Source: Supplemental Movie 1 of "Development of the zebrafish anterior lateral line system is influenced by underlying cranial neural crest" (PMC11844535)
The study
The authors image lateral line development in the head of living zebrafish embryos, and test whether cranial neural crest influences it by killing neural crest cells with a nitroreductase transgene and a prodrug.

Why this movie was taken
It is part of the basic description, with no ablation described. The embryo is Tg(cldnB:GFP;dRA:GFP;cldnB:H2AmCherry). Only GFP is shown: cldnB:GFP labels membranes of lateral line and other placode cells and epithelia; dRA:GFP also labels the lateral line. Single panel, lateral view, anterior left, centred between eye and otic vesicle. Confocal maximum projections, 25 to 42 hours post fertilization if the identification is right; interval not stated. No clock or scale bar.

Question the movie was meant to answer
How do the GFP-labelled lateral line cells in the head change in position, shape and grouping over time?

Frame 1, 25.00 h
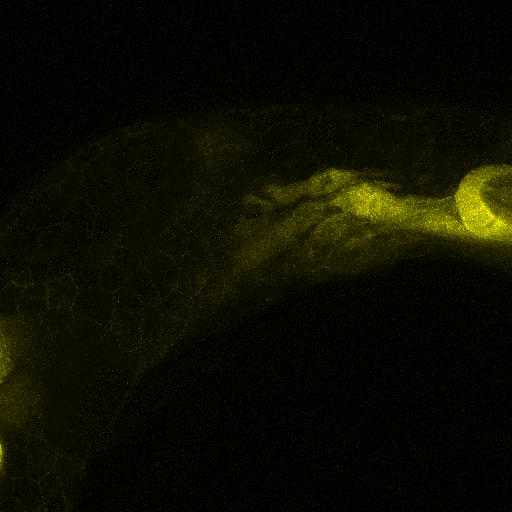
The anterior lateral line is being built from cranial placodes, ectodermal thickenings in front of the ear. From other work, these placodes produce both sensory neurons, which gather in a ganglion, and groups of epithelial cells that spread over the head. Those groups form neuromasts, organs whose hair cells detect water movement and whose support cells sustain them. Neural crest moves through the same region, and the wider study asks whether it guides this process; here no crest is removed, so the movie should provide the normal sequence.

At 25 h the lateral line tissue is still largely gathered near its source. GFP-rich cells form a dense mass just in front of the strongly labelled otic vesicle and remain joined to it by a tapering band. The mass probably combines placodal cells with the forming ganglion, which this membrane label cannot separate. Its anterior side has already begun to divide: one strand extends forward along the dorsal side, probably toward the supraorbital path, while a fainter, broader sheet slopes anteroventrally, probably toward the infraorbital path. No discrete rosette or neuromast is evident. Faint polygonal outlines farther forward are skin cells, and the signal at the anterior edge is most likely the front of the retina beside the dimmer lens, so the eye serves as an anterior landmark.

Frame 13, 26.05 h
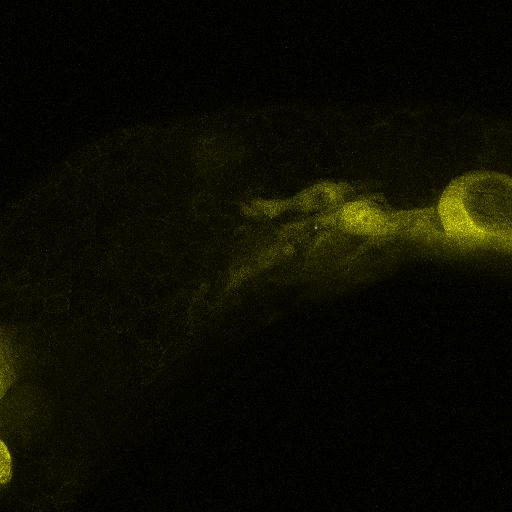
The lateral line tissue is resolving from a loose spread into more distinct cell groups. Just in front of the ear, the dense mass contracts into a rounder cluster and its band to the otic vesicle becomes fainter and narrower, probably as ganglion or placodal cells pack together. The dorsal strand changes from frayed cords into a smoother cord with a broad base, yet its tip hardly advances, so this is mainly consolidation.

The anteroventral sheet, by contrast, gradually narrows into a streak that reaches farther along its sloping path by the end of the hour. Collective migration could produce this, but a narrowing sheet or rising GFP could also make an existing path easier to see.

The otic vesicle moves closer to the cluster while the labelled part of the eye shifts backward, so the tissue between them is shortening, probably through the head straightening known at this age. Some cell displacement is therefore passive. No neuromast rosette is clear yet.

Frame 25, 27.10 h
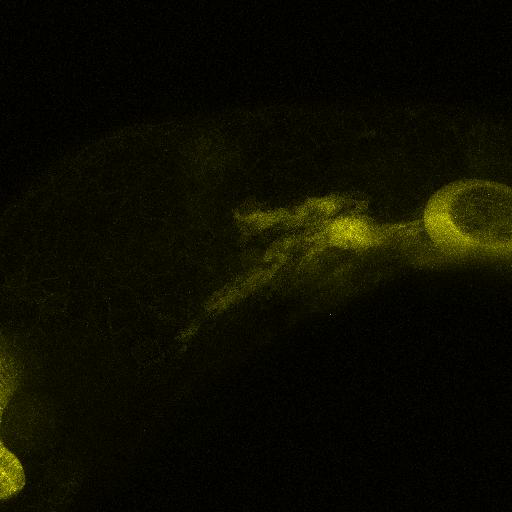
The anteroventral lateral line cells gather into a coherent stream, while the link between the cluster and the ear is thinning. Patchy signal along the presumed infraorbital path becomes a continuous, tapering streak by about 26.75 h, then its tip creeps only slightly farther. Faint cells already lay along this path, so the change is probably cells aligning and packing, with GFP perhaps accumulating, more than a long migration.

The dorsal strand does not lengthen relative to the cluster. Its front becomes ragged and broader again, so the smooth cord described earlier was transient; its cells are probably still rearranging or extending protrusions. A gap marks off its base from the bright cluster.

Behind the cluster, the band shrinks to fine strands reaching the otic vesicle. These could be central axons of ganglion neurons or stretched remnants of placodal tissue. Cluster and vesicle now shift forward together at nearly constant spacing as the eye moves backward, consistent with continued head straightening. No rosette is resolved.

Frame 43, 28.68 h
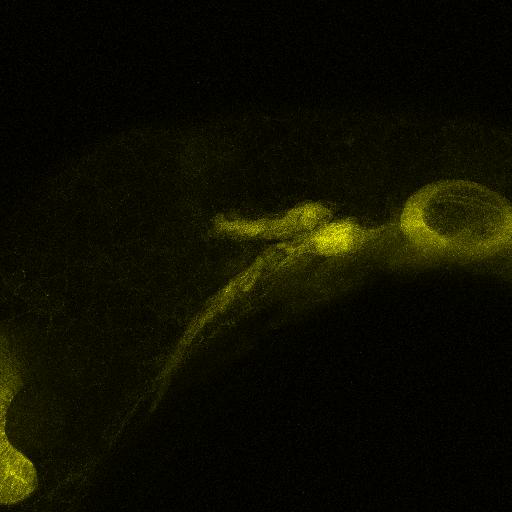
The presumed infraorbital stream now extends in earnest, so migration adds to the earlier packing. Its tip advances steadily along a path bending ventrally, probably around the back of the eye. The gain exceeds the cluster's forward drift, so head straightening alone does not explain it. The stream also narrows, as expected if cells follow a leading group while intercalating into a thinner column. Faint threads that lie beyond the main tip at 28.68 h are skin at the edge of the head: they appear abruptly at about 28.6 h, together with a row of epidermal nuclei in the companion movie of this embryo, because shallower tissue enters the recorded depth. They are not leader-cell protrusions.

The dorsal strand again consolidates into a smooth cord, lengthening only slightly relative to the cluster. Its base rounds into a knob with a persistent bright centre. This could be cells packing their membranes toward a rosette-like focus, or a ganglion lobe; a neuromast cannot be called yet.

The otic vesicle closes some of its gap with the compact cluster, while their connecting strands fade, consistent with continued tissue shortening and separation.

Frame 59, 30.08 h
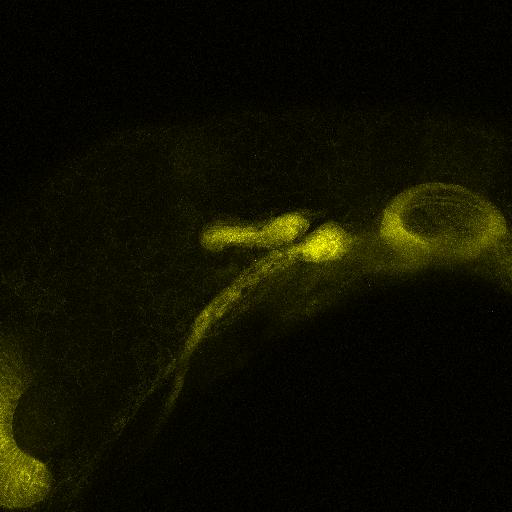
The lateral line tissue now divides rather than lengthens. The dorsal group pulls clear of the bright cluster as a dark gap opens behind its basal knob, while its ragged front rounds up. By 30.08 h it is a smooth dumbbell: two compact swellings joined by a narrower bridge. Its length relative to the cluster barely changes, so this is local packing and sorting, perhaps toward future neuromast groups; ganglion tissue remains possible for the knob, and no rosette is resolved.

The presumed infraorbital stream stops gaining length relative to the cluster, but its far end turns more steeply ventrally. A fainter, straighter line continues anteriorly past this turn and makes the stream look forked. It carries a row of epidermal nuclei in the companion movie, so it is the skin along the edge of the head, and the stream itself stays unbranched. Nearer the cluster, the stream tightens into a smoother column, consistent with continued packing.

The cluster–ear strands become nearly undetectable. Vesicle and cluster advance together at almost constant spacing while the eye moves backward, so head shortening continues, now mainly ahead of the cluster.

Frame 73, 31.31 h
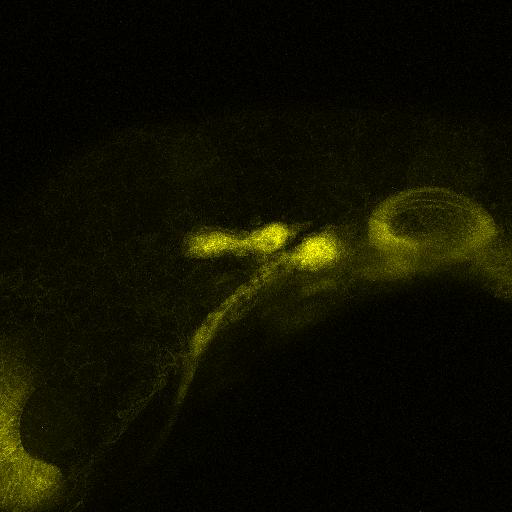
The dorsal lateral line cells are sorting into two groups. Their bridge pinches to a narrow neck, most clearly from about 31.1 h, while the front end swells and brightens to nearly match the basal knob. The whole dumbbell also moves slightly forward of the cluster without lengthening much, so cells are probably packing toward two centres while the group migrates a little. Two neuromast precursors would fit, but no rosette is resolved and the knob could still be ganglion. A thin strand trails from the knob toward the cluster, possibly axons or stretched cells.

The presumed infraorbital stream slowly lengthens ventrally beyond what the cluster's drift explains, and membrane signal stays concentrated at its bend while the part near the cluster looks fainter and looser. Cells may be accumulating at the bend. The straight line beside it resolves further into polygonal outlines, as expected of skin cells at the edge of the head.

The ear and cluster keep shifting forward as the eye moves backward, while skin nuclei over the dorsal cells hardly move in the companion movie. Head shortening therefore continues mainly in tissue beneath the skin.

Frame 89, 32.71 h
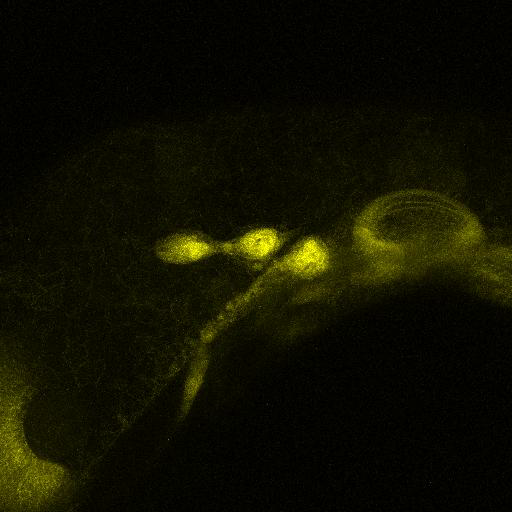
The dorsal lateral line cells now separate by migration as well as sorting. The front group moves away from the knob at about twice the pace of the cluster's forward drift, while the knob keeps its spacing from the cluster, so head shortening cannot explain the separation. Their neck thins to a beaded thread, probably a few stretched cells (as in the interneuromast chains of the trunk lateral line) or axons following the front group. The front group rounds into a tapered oval. The knob becomes rounder, with small dark spots inside a bright mass; these may be cell bodies outlined by membrane, but no rosette is clear and ganglion remains possible.

The presumed infraorbital cells redistribute past the bend, so the accumulation there was transient. From about 32.3 h the far segment brightens into a spindle while the segment nearer the cluster thins to a beaded strand, with a sharper kink between them. The tip advances little, so cells are probably packing behind it.

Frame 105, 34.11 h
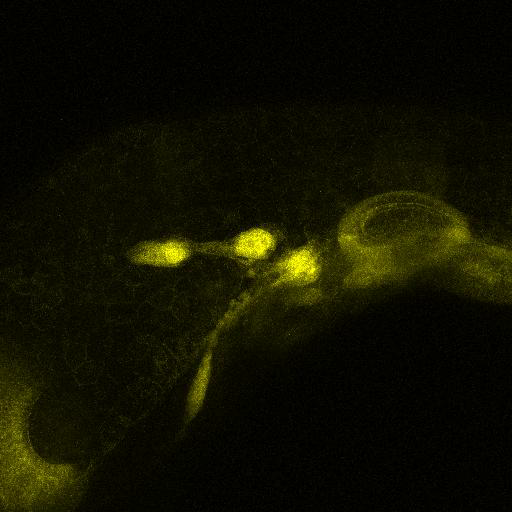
The front dorsal group is now clearly a migrating unit. It advances steadily along the presumed supraorbital path while the knob moves much less, so their spacing grows by roughly a fifth. Skin nuclei over this path hardly shift in the companion movie, so neither head shortening nor sliding skin can account for it. The group is polarised, with its brightest membrane packing toward the rear and a dimmer, tapered front. In the trunk primordium, loosely organised leaders likewise precede tightly packed trailing cells, though no rosette is resolved here. Behind it, the beaded thread lengthens into a broader, faintly granular ribbon by about 33.4 h. This favours a chain of stretched cells over axons alone.

The presumed infraorbital tip hardly moves. Its far cells brighten into a compact spindle, probably by packing, and a thin neck sets them off as the earlier kink smooths out. Nearer the cluster the strand frays and loosens, so this stream may also be partitioning. Faint material now spans knob, strand and cluster, possibly axons or straggling cells. The ear continues closing on the cluster.

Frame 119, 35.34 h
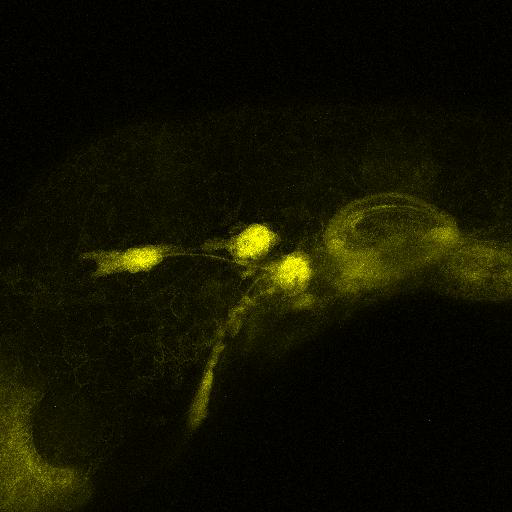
The front dorsal group accelerates along the presumed supraorbital path and exposes what is probably its nerve. Its dim leading part lengthens and splits into two blunt prongs, probably leader-cell protrusions. The dense rear also advances while the knob stays put, so the group is migrating as well as stretching.

Behind it, the granular ribbon parts: a short stub remains on the knob and a tapered tail on the migrating group. From about 34.5 h a smooth, fine thread becomes distinct, curving beneath the knob toward the cluster. In the trunk, lateral line axons extend with the migrating primordium, so this is probably an axon bundle running beside the stretched cells. A thread bypassing the knob favours the cluster as ganglion and the knob as a neuromast precursor. From other work, the anterodorsal ganglion innervates both the supraorbital and infraorbital lines, and two otic neuromasts form in place beside this primordium at about 1.5 days (PMC12824826), which would suit the knob, though no rosette is resolved.

The presumed infraorbital tip barely moves. Its spindle slims and its strand becomes lumpier, so the partition there remains incomplete, while fine threads near the cluster may be another nerve.

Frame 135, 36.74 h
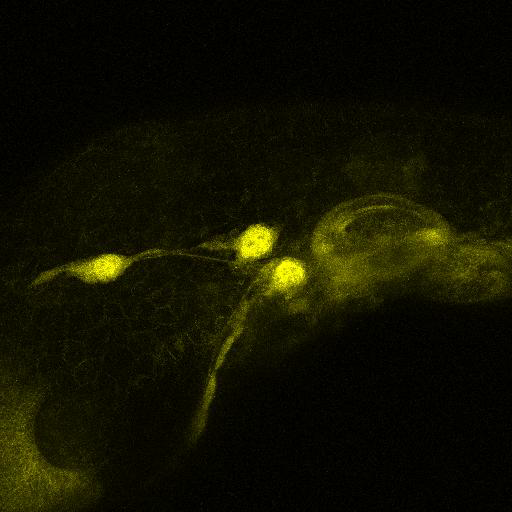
The front dorsal group keeps migrating along the presumed supraorbital path, widening its spacing from the stationary knob by roughly a third. Its two leading prongs give way to a single tapered tip by about 36.0 h, which then lengthens and bends ventrally, probably as leader cells resolve onto one route around the eye. The dense body rounds up behind them, so cell packing and migration continue together. A drawn-out tail now trails from its rear, probably stretched cells lagging behind, while the fine thread beneath the knob still reaches toward the cluster and lengthens with the group, supporting an axon bundle that extends with it.

The presumed infraorbital cells smooth from a lumpy strand into two slender spindles separated by a persistent narrow neck, so partitioning becomes clearer while the tip creeps only slightly. A faint filament beside the nearer spindle may be its nerve. The knob stays compact without a resolved rosette, and the ear still closes on the cluster.

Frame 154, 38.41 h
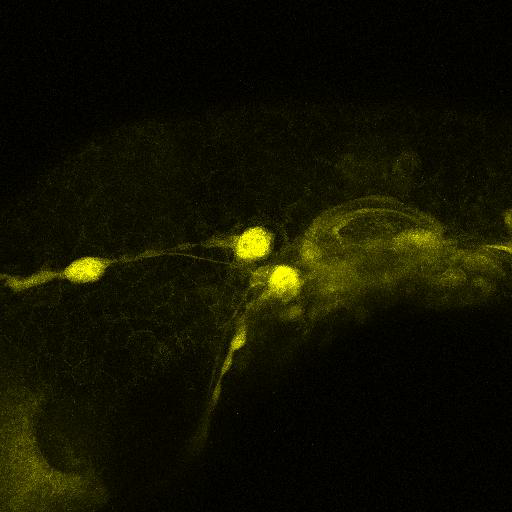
The front dorsal group begins to split into a compact body and a leading strand, as if cells were being left behind to form an organ. Its body rounds into a tight oval and slows, widening its spacing from the knob by only about a tenth, while the narrow strand ahead lengthens until its tip leaves the field. The trunk primordium deposits future neuromasts in a similar way, but no rosette is resolved here.

Behind the body, the lagging tail and the knob's stub rejoin by about 37.6 h into a thin strand, so the earlier parting was temporary. The finer thread still diverges beneath the knob toward the cluster, supporting a cell chain running alongside a nerve.

The presumed infraorbital cells gather into several beads, the brightest nearest the cluster, so the two-spindle division was not final. Fine threads separate alongside them and reach back toward the cluster, probably axons. The far end dims, through thinning or moving deeper. The ear still closes on the cluster, and bright tissue, probably posterior lateral line, enters behind it.

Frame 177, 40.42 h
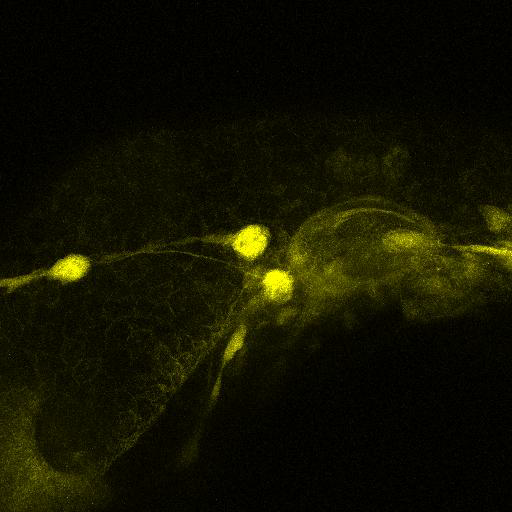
The front dorsal group continues to slow. Its compact body now drifts forward, widening its spacing from the nearly stationary knob by only about 8%, while its leading strand still runs out of the field. This strengthens the reading of a settling neuromast precursor with other cells continuing ahead, though no rosette is resolved. The thin cell chain persists behind it, and the finer thread stays continuous to the cluster, where it meets threads from the infraorbital path. That convergence supports the cluster as ganglion, with a nerve branch for each line.

The presumed infraorbital cells regroup: the two beads nearest the cluster merge early into one spindle, leaving a smaller bead beyond it on a thin neck. The several-bead pattern was therefore transient. The faint tip creeps only slightly ventrally.

The ear closes further on the cluster, and more presumed posterior lateral line tissue enters behind it, but the eye no longer moves backward. Any remaining head shortening therefore lies mostly around the ear. Skin cell borders appear abruptly at about 40.3 h, together with many epidermal nuclei in the companion movie, so this is a change in captured depth rather than new expression.

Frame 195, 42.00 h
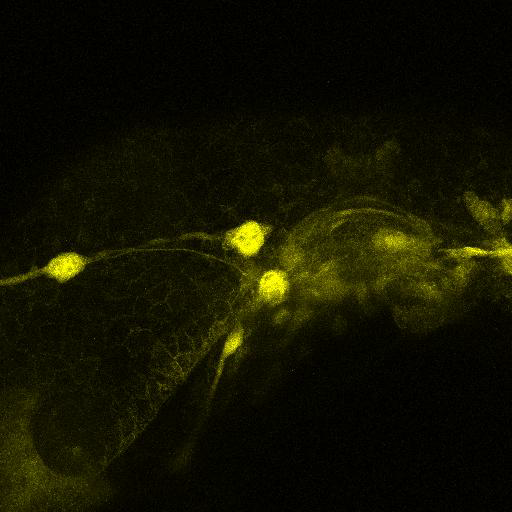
The front dorsal group has almost stopped migrating. Its spacing from the knob grows by only 1–2%, while its strand still extends ahead out of the field. This fits a neuromast precursor left behind by continuing cells. Behind it, the chain becomes thin and slightly beaded, resembling interneuromast cells, and the finer thread runs clearly from the group's rear to the cluster, as expected of its nerve.

The knob becomes angular, with short points on both sides around a dark-spotted centre. Its edge cells may be stretching while the middle stays packed, but no rosette is resolved.

The presumed infraorbital cells simplify: the spindle nearest the cluster shortens into a compact teardrop, and the smaller bead beyond it flattens into a thin strand, so that bead was not a stable group. The far tip hardly moves.

The ear and cluster drift slightly forward together, and branching, presumably posterior lateral line tissue enters behind. The movie ends with compact groups linked by strands, before visible hair cell organs.

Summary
Times follow the 25–42 h caption; a companion movie of the same frames with H2AmCherry nuclei supports that identification. The anterior lateral line is built as placodal cells spread from a source near the ear, pack into compact groups and stay linked by thin strands, while sensory neurons probably gather in a ganglion. At 25 h the GFP-labelled cells form a mass with a dorsal strand and an anteroventral sheet. By 28.7 h the mass is a compact cluster, probably ganglion, and the sheet has become a narrow, lengthening, unbranched stream, probably infraorbital. From 30 to 32.7 h the dorsal cells pinch into two groups. The front one then migrates along the presumed supraorbital path, fastest around 34–37 h, slows from 38 h and nearly stops by 42 h with a strand running ahead. A fine thread, probably its nerve, joins it to the cluster. The infraorbital stream repeatedly regroups, ending as a teardrop and a thin strand. The ear closes on the cluster over the movie, and until about 38 h the eye moves backward, probably as the head straightens. Skin nuclei hardly move meanwhile, so this passive displacement lies mainly beneath the skin.

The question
The movie answers this partly. Position and grouping are clear for the dorsal cells: one strand (28.68 h) becomes two groups (32.71 h), whose spacing roughly doubles by 36.74 h and grows only modestly by 42.00 h. Shape changes from ragged strand to dumbbell to compact ovals on a thin chain. The infraorbital cells change from sheet (25.00 h) to column (28.68 h), then spindles (36.74 h) and a teardrop (42.00 h), but their later tip dims and may deepen, and the recorded depth changes at least twice (about 28.6 and 40.3 h). A membrane label in projection cannot resolve individual cells, rosettes or depth, or prove which groups are neuromast precursors, ganglion or nerve. With no crest ablated, it cannot show what guides them.

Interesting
1. From about 34 h the cluster drifts forward beneath the dorsal knob, which stays nearly still, as do the skin nuclei around it. The knob may be anchored near the skin while the cluster, as ganglion, moves with deeper tissue. From other work, otic neuromasts form in place beside this primordium at about 1.5 days (PMC12824826), which would suit the knob. Confidence is moderate, since the projection hides depth. Test: depth-resolved imaging with a neuronal reporter and a support-cell marker.

2. A fine thread lengthens with the migrating dorsal group and runs to the cluster. Axons may be towed by the migrating cells, as in the trunk. I am fairly confident it is a nerve, but not of who leads. Test: label axons separately, then ablate the front group or the ganglion.

3. Dorsal groups persist once formed, whereas the visible infraorbital beads merge and flatten. In a light-sheet movie from the same study, with crest present, a compact infraorbital group does appear beneath the eye by about 40 h (assuming its 33–52 h caption) and persists. The infraorbital line may therefore stabilise a group farther along its path, where this movie dims, rather than lack the means to stabilise one. Confidence is low from one embryo of each kind. Test: image the whole infraorbital path in depth in several embryos, with a nuclear label bright enough to follow the stream's own cells.

